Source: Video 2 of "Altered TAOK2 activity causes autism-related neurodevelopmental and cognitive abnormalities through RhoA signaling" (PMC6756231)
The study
The authors examine TAOK2, a kinase gene in the 16p11.2 chromosomal region, using Taok2 heterozygous and knockout mice, and test TAOK2 variants found in people with autism in cells and neurons.

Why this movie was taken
It is part of the tests of two de novo variants in living cultured mouse cortical neurons at 14 days in vitro. Four panels, left to right, labelled in the first frame: Control (probably the GFP marker alone; not spelled out for the movie), TAO2B (normal TAOK2β), TAO2B A135P (missense change in the kinase domain) and TAO2B P1022 (C-terminal truncation). Each shows dendrite from a different neuron. Neurons also express membrane-bound (palmitoylated) GFP, which outlines dendrites and their filopodia/spines; it does not report TAOK2 itself. Contrast appears inverted, so GFP is dark on a light background. Epifluorescence, 60x objective, one image every 2 s for 5 min (151 frames). No clock or scale bar is visible.

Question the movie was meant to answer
Does expressing normal TAOK2β or either variant affect the movement of dendritic filopodia/spines over 5 min, and do the conditions differ?

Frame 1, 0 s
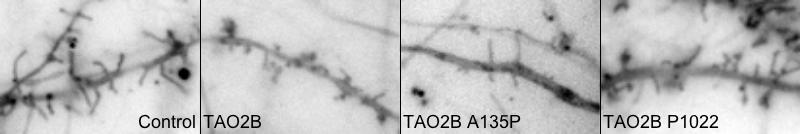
These cortical neurons, at 14 days in vitro, are at the stage when dendrites are still sampling for partners. Actin polymerising inside thin filopodia pushes their membrane out, while retrograde flow and contraction pull it back. Contact with an axon can stabilise some protrusions, which shorten and gain a head as they become spines. TAOK2 is a MAP3K-family kinase that activates JNK and p38 pathways, and in other work it phosphorylates Septin7 to support spine maturation. The movie asks whether extra normal TAOK2β, a kinase-domain variant (A135P, probably impairing catalysis) or a C-terminal truncation (P1022) alters protrusion movement over minutes.

Palmitoylated GFP shows a mixed, immature population at the start. The control dendrite carries many long, thin, sometimes bent protrusions. The TAO2B dendrite bears mostly short, stubby ones. The A135P shaft is comparatively bare, with a few slender protrusions, some extending toward a neighbouring thin neurite. The P1022 dendrite has both thin processes and spine-like ones, including, in the close-up, a bulbous head on a short neck. Shape alone cannot reveal whether that head is synaptic. With one dendrite per condition, these differences may be cell-to-cell variation, and a still frame says nothing yet about motility.

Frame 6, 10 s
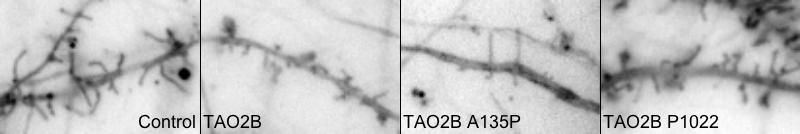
Filopodia on the control and A135P dendrites are already growing in these first 10 s. On A135P, one of the two long processes starts with its tip short of the neighbouring neurite and closes roughly half of the remaining gap, while its base and its partner stay put. On the control, the arched filopodium's free end creeps forward and one arm of a small forked protrusion begins to lengthen. Actin assembly at these tips probably outpaces retrograde flow. The short protrusion under the A135P shaft instead bends, its tip curling to the opposite side by 6-10 s. TAO2B and P1022 protrusions mostly keep their outlines, although the whole P1022 field begins a slow slide that is not protrusion movement.

Inside the A135P shaft, palmitoyl-GFP-rich patches shift along its length within seconds. Palmitoylated GFP can also label internal membranes, so these are probably endosomes or other carriers on microtubules. The swelling looks less compact too, but this whole panel lightens over the same seconds, so its loosening is uncertain. Such trafficking is ordinary in dendrites and cannot be attributed to the variant from one cell.

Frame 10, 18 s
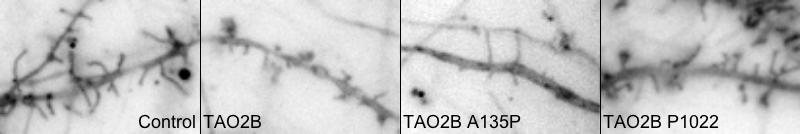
The growing A135P process now reaches the neighbouring neurite and begins to lean. Its tip comes up to the neurite by about 16-18 s and, from 14 s, slides sideways while its base stays put. The other long process barely moves, so a shift of the whole dendrite is unlikely. The newcomer's tip may be sliding along the neurite or passing above or below it; contact cannot be confirmed here. The hooked protrusion under the shaft meanwhile straightens, its curled tip at 10 s becoming a short stub pointing straight out by 18 s. In other cortical neurons, actin assembly at dendritic filopodial tips is restrained by myosin-II at the base (PMC9998662), and a changing balance of the two could both lengthen and bend these processes.

GFP-rich patches inside this shaft keep regrouping within seconds, which fits continued carrier traffic.

Control filopodia move too: one arm of the forked protrusion keeps lengthening and the arched filopodium advances a little further. TAO2B and P1022 protrusions largely hold their shape. Growth on both control and A135P gives no sign of a variant effect.

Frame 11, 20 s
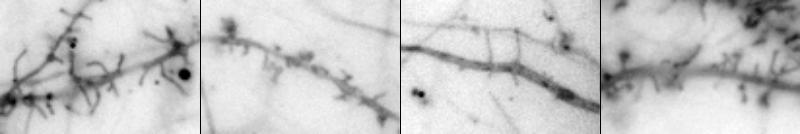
The protrusions on all four dendrites essentially hold still over these 2 s, so actin assembly at their tips and rearward flow probably stay near balance, or change too slowly to see in one interval. On the P1022 dendrite, the slender filopodium and the broader, forked protrusion beside it keep their bases, lengths and tip positions. The GFP-rich spot near the fork also stays in place. The gap between the fork's arms looks slightly filled in, but without any tip displacement this could be a small focus change rather than membrane spreading.

On the A135P dendrite, the two long processes still span to the neighbouring neurite, and the short stub below the shaft keeps its new, straightened shape. The earlier swinging therefore shows no clear continuation here, which fits filopodial movement in short bouts with pauses. Two quiet seconds cannot rank the conditions by motility.

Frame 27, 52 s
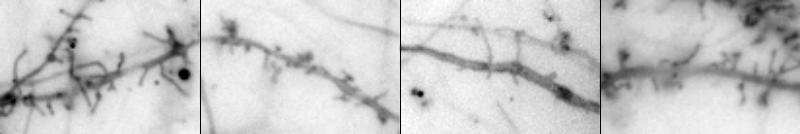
The control filopodia are growing and withdrawing side by side. The arched filopodium drives its free end toward the neighbouring upright process, mostly before about 36 s, nearly closing the gap by 46-52 s. Actin assembly at the tip probably outran retrograde flow, then came closer to balance; the images cannot show whether the two membranes touch. The lengthened arm of the forked protrusion withdraws over the same time, and a slender filopodium beside the GFP-dense cluster shortens by about 32 s, so each protrusion is controlled on its own.

In a nearby control neurite, a compact palmitoyl-GFP-rich spot stays beside a filopodium's base until about 30 s, then moves along the neurite away from it, fastest around 36-46 s. The filopodium stays behind, so the spot is probably a membrane carrier or travelling varicosity.

On A135P, the long process that had just reached the neurite bends further and by about 32-36 s extends past it, so meeting the neurite did not stop its growth; its partner stays upright. TAO2B and P1022 protrusions change less. Active control filopodia argue against assigning motility to A135P alone.

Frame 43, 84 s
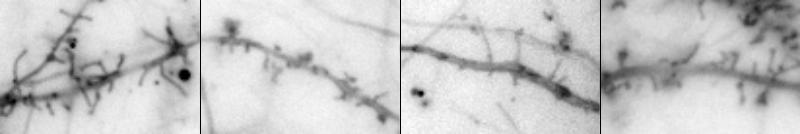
The control dendrite now starts its longest extension while other filopodia nearby withdraw. From about 60 s a thin process grows out of the short, GFP-dense protrusion at the dense junction further along the dendrite, advancing steadily to 84 s. Over the same seconds the arched filopodium begins to draw back from the upright process, and the slender filopodium beside the GFP-dense cluster loses about half its length, mostly between 62 and 74 s. Bases stay put, so the actin balance has probably tipped toward assembly at one tip and toward rearward flow at the others. The arched filopodium's close approach therefore gave no lasting stop.

The GFP-rich spot that had travelled along the control neurite turns back at about 55 s. Reversal fits a carrier or varicosity moving on mixed-polarity microtubules better than a growing tip.

On A135P, the stubby protrusion by the shaft swelling lengthens into a thin filopodium, while the long bending process largely holds its tilt. GFP-rich patches keep moving along this shaft. TAO2B and P1022 protrusions mostly keep their lengths, and control and A135P remain unseparated.

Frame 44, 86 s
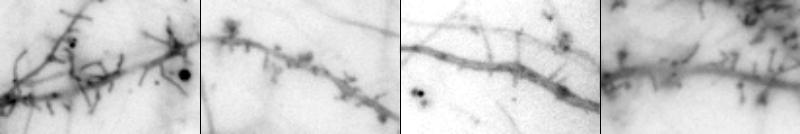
A thin filopodium beside the A135P shaft swelling, probably the one that had been lengthening, now swings on its base. It leans visibly further over toward the shaft within 2 s, while its root, the swelling and the short protrusion next to it stay in place, so the dendrite itself has not shifted. Its faint far end makes any length change uncertain. Polymerisation at the tip alone would not tilt the whole process, so myosin-driven pulling or rotation of the actin bundle at its base is more likely, with passive thermal swaying also possible. Such swinging could let one filopodium sweep a wider area for partners without growing.

Palmitoyl-GFP-rich patches in the nearby shaft look less distinct, which may be carriers moving on, but this panel also brightens overall, so dispersal is uncertain. Control, TAO2B and P1022 protrusions essentially hold still, and one swing cannot be attributed to the variant.

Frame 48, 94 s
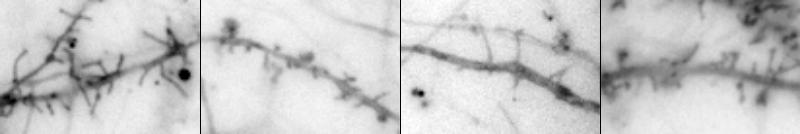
Two neighbouring filopodia beside the A135P shaft swelling come together. At 86-88 s they run nearly parallel. By 90 s the shorter one reaches further out and the longer one leans over toward it. At 92 s the shorter one has steepened and its tip meets the longer one partway along. By 94 s they share a single outer stretch above two separate roots, with a small gap between them. Tip assembly in the shorter filopodium and continued swinging of the longer one, from the same lean seen at 86 s, probably both contribute. In other neurons, filopodia that meet can adhere briefly or zip together, but in widefield these two may simply cross at different depths. If they stay joined as they move, adhesion becomes more likely.

Inside the shaft, palmitoyl-GFP-rich material gathers along one edge just beyond the swelling from about 90 s, while the swelling stays dense, consistent with carriers moving past it or out of it. TAO2B is no longer still: below its shaft, near a pair of rounded protrusions, a short protrusion pushes out between about 86 and 94 s. Normal TAOK2β therefore does not prevent fresh outgrowth. Control and P1022 protrusions change little over these 8 s.

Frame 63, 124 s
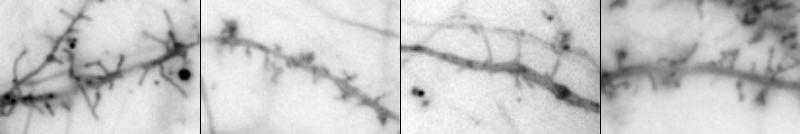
Control and TAO2B filopodia both extend in this interval. On the control, the thin process at the dense junction keeps lengthening. Elsewhere a long, slanting filopodium grows past its neighbour after their tips meet: the two form a V by about 104-108 s, then the long one pushes out beyond the junction, so the V becomes a Y with a new tail by 124 s. Both bases hold position, so tip actin assembly probably outran retrograde flow. Meeting the other process did not stop growth; they may adhere or merely cross at different depths. The arched filopodium meanwhile continues to withdraw.

On TAO2B, the new protrusion below the shaft becomes a thin filopodium, and a stub further along lengthens from about 108 s and bends. Added normal TAOK2β thus leaves extension possible.

On A135P, the two filopodia that met beside the swelling look like one slender process from about 108 s, which swings upright at about 116-124 s and nears the neighbouring neurite. Zippering fits, but withdrawal of one would look similar. P1022 protrusions mostly keep their shapes once the slide of the whole field is discounted.

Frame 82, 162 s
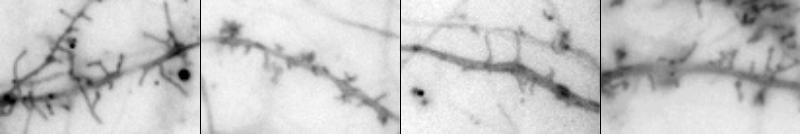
The A135P filopodium beside the shaft swelling reaches almost to the neighbouring neurite, then withdraws. It nearly spans the gap at 130 s, pulls back by 136 s and loses about half its length by 150 s. Tip actin assembly has probably dropped below retrograde flow, perhaps with myosin pulling, so any contact was not stabilised. The shrinking tip hooks or forks at about 148-156 s: either the two earlier filopodia partly unzip, or one slack tip buckles as it retracts. Across the shaft, a slender filopodium that lay along the dendrite swings outward and lengthens by about 136-140 s, then shortens toward 162 s.

The other conditions are moving too. The control's thin process at the dense junction keeps extending and reaches the edge of the field by 162 s, and the outer tail of the crossing pair lengthens until about 155 s. On TAO2B, the thin filopodium below the shaft reaches its longest at about 130-136 s, then withdraws almost completely by about 156 s. Growth followed by collapse at both A135P and TAO2B looks like ordinary exploration, not a variant effect. P1022 protrusions mostly keep their lengths.

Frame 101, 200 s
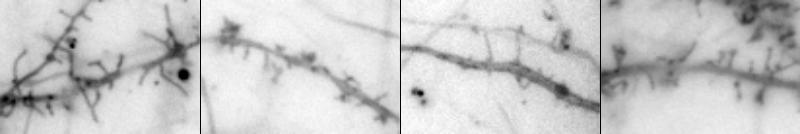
On A135P, one of the long processes that had reached the neighbouring neurite lets go and returns. Its tip leaves the neurite at about 164-172 s, draws back over roughly 30% of the gap by 176-180 s, then grows back by about 192 s while its partner stays attached or alongside. Arrival at the neurite was therefore not a stable contact.

Across the shaft, the outward-swung filopodium shortens away, and two filopodia beside it repeatedly meet and part. They close into a V by about 166-170 s; a thin tail reaches from the junction to a small GFP-rich spot at 180 s. At 184-190 s they look separate, with the second still reaching the spot; they close again by 194 s and the tail withdraws by 200 s. This suggests weak, reversible adhesion, though crossing in depth remains possible. The spot was present, drifting slowly, before the tail arrived, so it is probably debris or a vesicle outside, not membrane shed by the filopodium.

The filopodium beside the swelling shrinks to a low bump. On the control, the process at the dense junction stops extending and begins to withdraw, and the slender filopodium by the GFP-dense cluster shortens. A TAO2B stub lengthens from about 176 s. P1022 protrusions largely hold.

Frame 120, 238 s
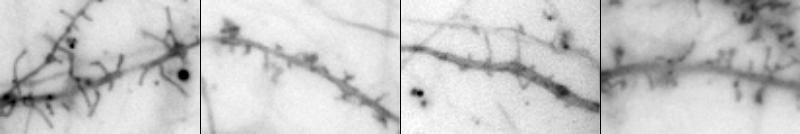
A control filopodium beside the GFP-dense cluster grows back out, about doubling its length, mostly between 206 and 236 s, while its base and a short, thick neighbour stay put. This is the same slender filopodium that lost half its length at 62-84 s and shortened again near 190 s, so one protrusion can switch between withdrawal and regrowth within tens of seconds. GFP-rich material also streams out of the cluster along the neurite at about 222-238 s, probably carrier traffic, with some focus change possible.

In the crossing control pair, the slanting filopodium's outer tail withdraws at about 202-208 s. The beaded filopodium's tip is left bending to the other side, and by 224-232 s a gap separates the two. Their join was therefore reversible. The long process at the dense junction keeps shortening slowly.

On TAO2B, the stub that had lengthened rounds up into a headed shape at about 212-228 s and then shortens, a quick change from filopodium-like to spine-like form, though not evidence of a synapse. On A135P, the two filopodia stay roughly V-shaped. P1022 protrusions mostly keep their lengths. Control and TAO2B remodelling weakens any case that motility is specific to A135P.

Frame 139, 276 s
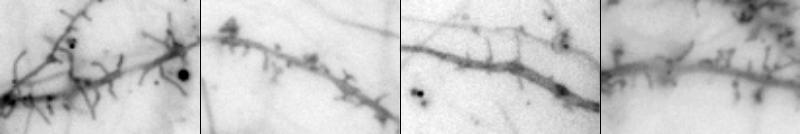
The control dendrite keeps exploring, with different tips doing opposite things. A short filopodium just along the shaft from the crossing pair holds its length until about 246 s, then more than doubles by 276 s, its tip curving outward. Its base stays put, so tip actin assembly has probably overtaken retrograde flow. The crossing pair, recently apart, is joined again as a Y, and its outer tail sweeps across at about 244-256 s; repeated joining and parting fits weak adhesion but does not exclude crossing at different depths. The long process at the dense junction continues to shorten.

On A135P, the V-shaped pair is reduced to one filopodium after about 250 s, most likely because one partner withdrew. One long process again falls short of the neighbouring neurite from about 262 s. Beyond the swelling, the shaft edge bulges outward into a broad fringe, clearest from about 260-268 s, which could be a small lamellipodium-like actin sheet.

On P1022, a low, GFP-rich dome rises from the shaft beside the box-like group of protrusions from about 246 s, the first clear change there; it may be growing membrane or material coming into focus. TAO2B protrusions mostly hold their lengths.

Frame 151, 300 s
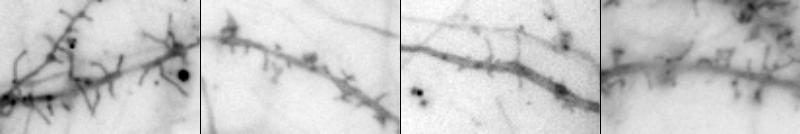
All four dendrites end the movie with some remodelling. On TAO2B, the clustered protrusions at one end send up a pointed extension from about 276-280 s. On P1022, the dome beside the box-like group keeps rising into a rounded arch, while most neighbouring protrusions keep their shapes. On A135P, a small protrusion on the side facing the neighbouring neurite shrinks until barely distinguishable from the shaft, whereas opposite the root of the nearby long process a low bump extends into a short stub, clearest from about 288-292 s. Actin assembly is probably winning in one and retrograde flow in the other, so control is local to each protrusion. The long process stays bent and short of the neurite, and GFP-rich patches keep shifting along the shaft. On the control, the crossing pair's tail shortens back to a V.

Over the five minutes, control, TAO2B and A135P dendrites all extended and withdrew filopodia; those of TAO2B were mostly shorter. P1022 protrusions were the steadiest, apart from the late dome. This could reflect a TAOK2-dependent difference, but starting shapes and focus differed too, and one dendrite per condition cannot separate an effect from cell-to-cell variation.

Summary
Dendritic filopodia explore by balancing actin assembly at the tip against rearward flow and myosin pulling, and each one does so largely independently. Palmitoylated GFP shows the largest excursion on the control: a thin process grows from a dense junction between about 60 and 160 s, then slowly withdraws to 300 s. Nearby, an arched filopodium advances until about 50 s and then retracts, and a slender one shortens and regrows more than once. On A135P, a long process grows to the neighbouring neurite by about 18 s and past it, lets go at 164-188 s, returns, and falls short again after about 262 s; its partner persists. Beside the shaft swelling, two filopodia meet (86-94 s), nearly reach the neurite at 130 s, then collapse by about 180 s.

TAO2B also remodels: one filopodium grows from about 86 s and has withdrawn by 156 s, a stub repeatedly lengthens, bends and rounds up, and a cluster sends out a point after 276 s. Most P1022 protrusions keep their shapes once the steady slide of the whole field is discounted; the clearest change is a dome rising beside the box-like group after about 246 s.

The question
The movie answers this only partly. Filopodia extend and withdraw on control, TAO2B and A135P, so neither normal TAOK2β nor A135P, reported elsewhere to be kinase-inactive (PMC9734055), abolishes movement. Overall protrusion change is similar in control and TAO2B, slightly greater in A135P and most restrained in P1022, but P1022 is also the most blurred and drifting field. TAO2B protrusions are mostly shorter rather than still. A control dendrite in the companion knockdown movie changed about as much as A135P here, so the small difference between these panels is within what different control cells may show. One dendrite per condition, different starting shapes and unequal focus prevent a ranking. Tracking tip displacement across many neurons would be needed.

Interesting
1. Filopodia of the same dendrite meet, part and meet again (A135P, 166-200 s; control, joined from about 104 s, apart at 224-232 s, rejoined by about 244 s). Weak, reversible adhesion could steer exploration. Confidence is moderate for the meetings and low for adhesion, because processes may cross in depth. Fast volumetric super-resolution imaging, with cadherin or protocadherin perturbation, would test it.

2. Reaching a neurite does not guarantee staying: on A135P one filopodium nearly arrives and collapses, one long process arrives, lets go and returns, and another persists. Local adhesion or synaptic signals may decide survival. I am confident of the withdrawals, but contact is unproven. Labelling axons and PSD-95, with calcium imaging, could link contact to outcome.

3. GFP-rich patches travel along the A135P shaft, and a spot in a control neurite moves away from a filopodium's base at about 30-55 s, then returns by about 120 s. Membrane carriers might supply growing filopodia. Movement is convincing, but carrier identity and any supply role are guesses. Imaging Rab11 with GFP, then blocking microtubule transport, would test both.

